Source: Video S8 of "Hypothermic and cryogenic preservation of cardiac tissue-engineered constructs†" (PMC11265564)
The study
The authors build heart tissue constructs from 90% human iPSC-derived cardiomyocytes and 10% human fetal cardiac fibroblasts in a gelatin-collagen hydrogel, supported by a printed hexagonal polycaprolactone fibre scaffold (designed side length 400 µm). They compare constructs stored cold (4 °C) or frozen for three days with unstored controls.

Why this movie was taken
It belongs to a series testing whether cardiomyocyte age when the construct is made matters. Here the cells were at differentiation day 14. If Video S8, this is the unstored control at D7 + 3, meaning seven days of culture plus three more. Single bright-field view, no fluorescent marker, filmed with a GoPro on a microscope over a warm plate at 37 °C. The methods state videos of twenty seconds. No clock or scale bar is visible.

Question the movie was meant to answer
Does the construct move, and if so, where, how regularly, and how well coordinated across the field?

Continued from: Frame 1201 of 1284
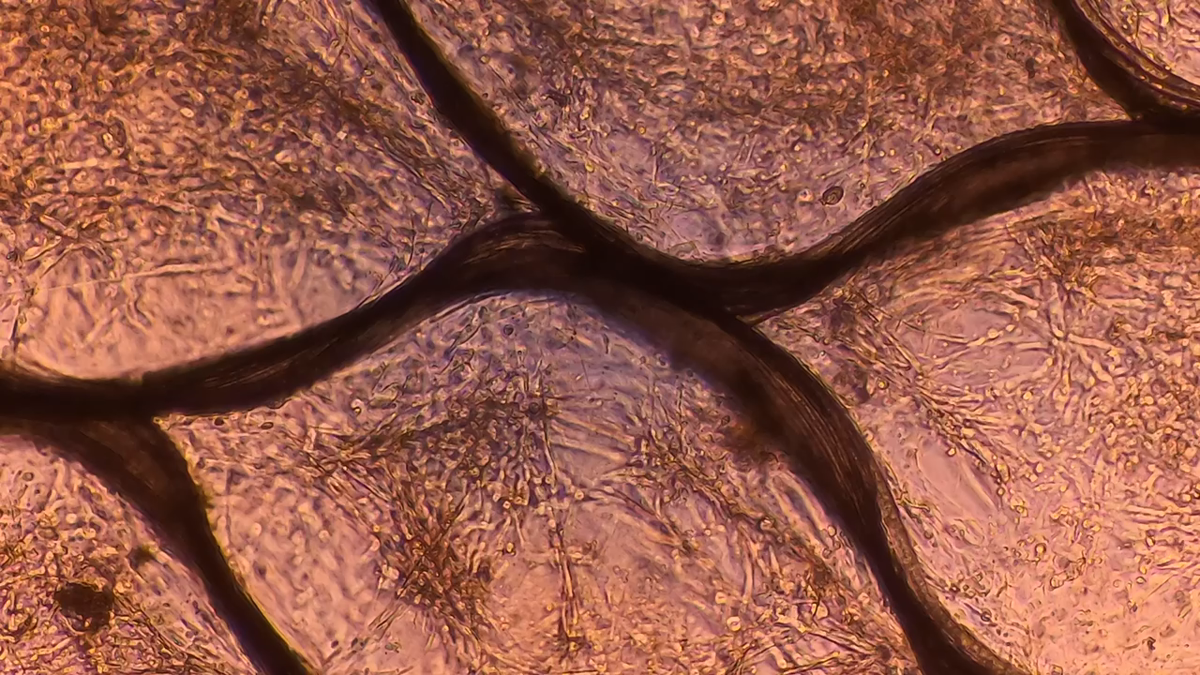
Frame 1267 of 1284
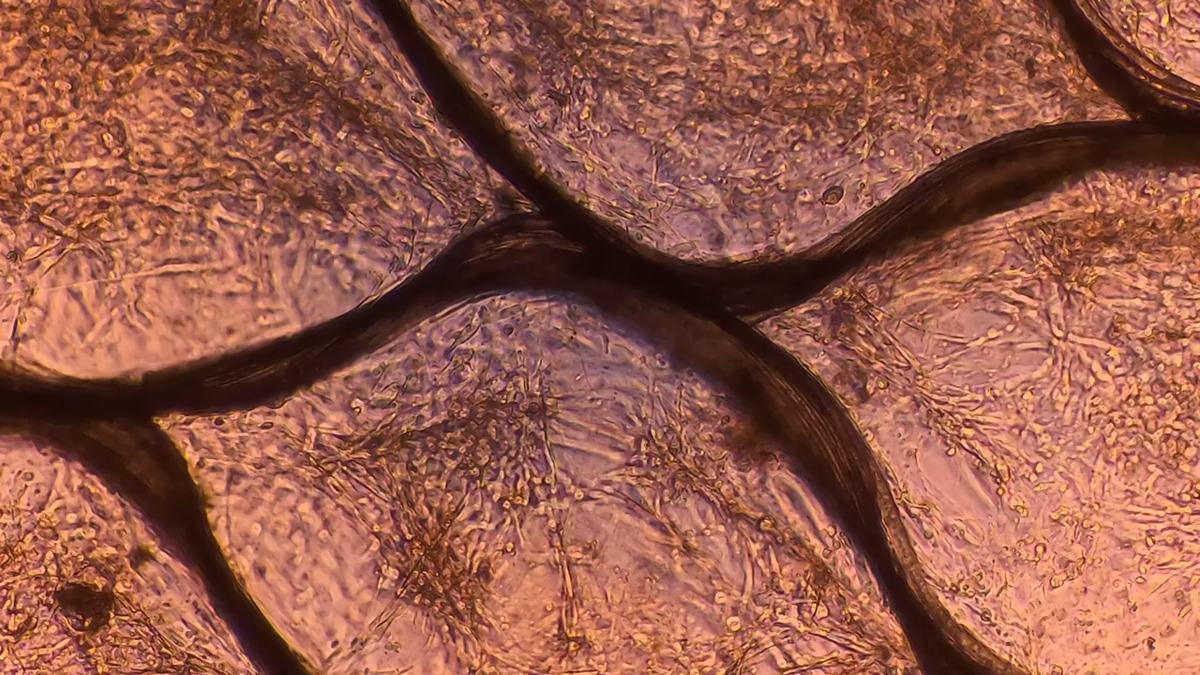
The tissue makes no contraction as the clip nears its end. In the right-hand compartment, the cells meeting at the node, the beaded process reaching toward it and the loose end of the diagonal strand bundle keep their spacing from the scaffold, with no local pull and recoil. One more cycle of the faint sway carries cells and walls together.

If the clip lasts about twenty seconds, this adds roughly one second and brings the time without a local twitch to about 19.7 seconds. Even three strong local beats per minute would then have been likely to show once.

The movie therefore gives no evidence that the tissue in view shortens, and the only rhythm is a whole-field sway of uncertain origin. Weak rhythmic contraction, infrequent firing and electrical silence still fit. If this is the unstored control, storage injury cannot explain the stillness, and immature cardiomyocytes or poor force transmission are possible guesses; if it is the cold-stored construct, incomplete recovery remains possible. Calcium imaging or pacing could separate these.

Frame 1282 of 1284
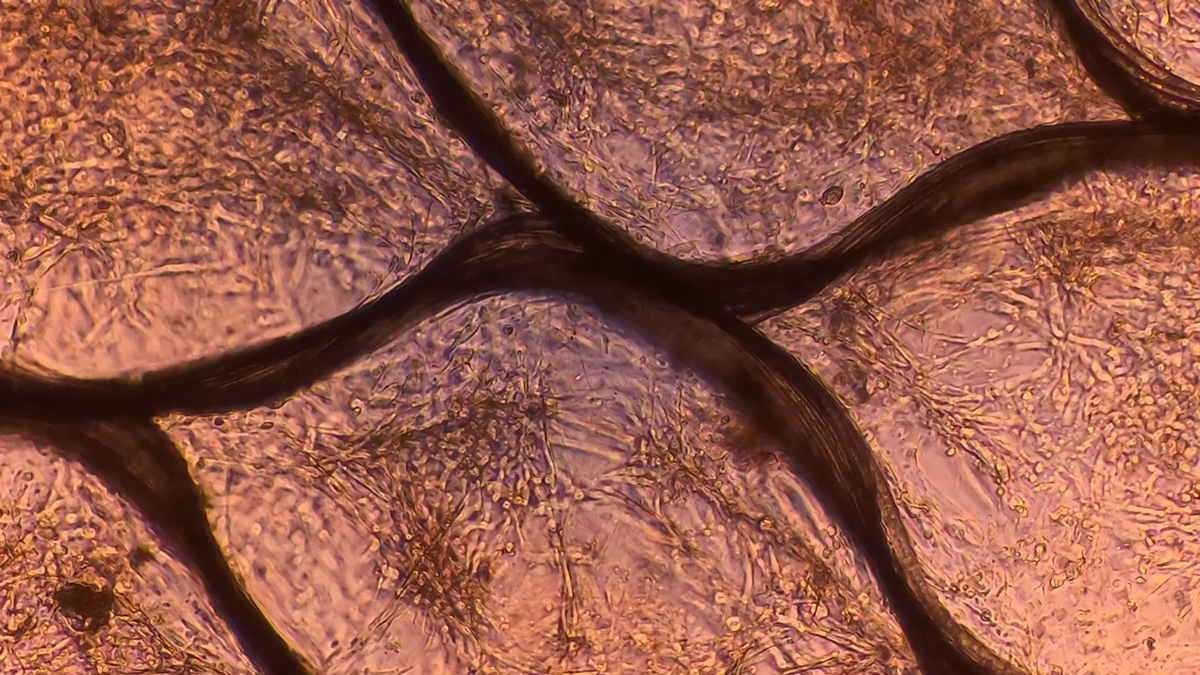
The tissue ends the clip without contracting. In the compartment above the left-hand wall junction, the long, straight process crossing sparse gel neither shifts against its surroundings nor slackens, and the dense cell layer beside it keeps its distance from the scaffold. Such a straight process may carry steady tension, probably from a spread cell such as a fibroblast, but its shape alone cannot show this. A twitch in the neighbouring layer should displace it if the two are mechanically linked, and none is seen.

If the clip lasts about twenty seconds, this adds roughly 0.23 seconds and completes about twenty seconds without a local twitch. The movie closes with no visible shortening in any compartment; the slight motion that remains is shared by cells and scaffold. That describes mechanical output only: it does not show that the cardiomyocytes are dead, electrically silent or uncoupled.

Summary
The construct combines human iPSC-derived cardiomyocytes, which should generate force, with fetal cardiac fibroblasts that remodel and link the gel. In such tissue generally, self-paced action potentials raise calcium, cross-bridges shorten the cells, and gap junctions spread excitation. Here, elongated cells form strands, radiating nodes and dense clusters between polycaprolactone walls, a layout that could carry force, although bright-field shows neither cell type nor coupling.

Over the clip (about 20 seconds if the methods apply), no compartment shows a local pull and recoil, and the network keeps the same layout from start to end. Three small motions involve cells and scaffold together. A slow drift moves the field by about a micrometre or two. Two knocks, near frame 100 and more strongly near frame 631, each last about 0.2 seconds. Finally, the whole field sways by roughly 0.2 µm about once a second (mean spacing about 65 frames) for most of the clip. The tissue in view does not measurably shorten; its electrical state is unknown.

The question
The construct moves very slightly and fairly regularly, but as one rigid piece. Wall edges travel about as far as the cells, and no region converges on a point, so the field contains no resolvable beating to locate and no coordination to judge. The stillness is not poor sensitivity: at the right-hand node, a simulated rhythmic inward pull of about 0.1 µm was readily detected. Very weak, out-of-focus or single-cell twitches could still be missed.

The roughly once-a-second sway could come from cardiomyocytes beating elsewhere in the construct and tugging this region bodily, or from vibration. The movie cannot tell which. By file order this is most likely S8, the unstored control: the next file, which would be S9, shows a different construct beating vigorously. If those labels hold, this control region contracts far less than the cold-stored one, but one field of one construct is no measure of what storage does.

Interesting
First, the sway has a plausible cardiac rhythm without local deformation. In the S6 file (same cell age, before storage) and the S9 file, beating is seen as bodily movement together with local deformation. The S10 file shows no comparable sway once it settles, while the S7 file has a smaller, less regular one. This makes a constant fault of the setup less likely, but vibration could vary between recordings; my confidence in a cardiac source is low to moderate. Filming the construct edge, an empty scaffold on the same stage, or calcium alongside displacement would decide it.

Second, the cells are unevenly organised: nodes of radiating cells and dense clusters sit beside sparse gel. Local traction, probably with fibroblasts contributing, may have gathered them, or seeding may have been uneven. The pattern is clear; its cause is uncertain. Time-lapse from casting, with troponin, vimentin and connexin-43 staining, would show how it arises and whether sparse gel interrupts coupling.

Third, the walls curve in every visible arm. Gel compaction may have bent them over days, but fabrication or handling could too. My confidence in a tissue cause is low. Imaging the same scaffold before seeding, and after cutting or digesting the gel, would test for stored tension.

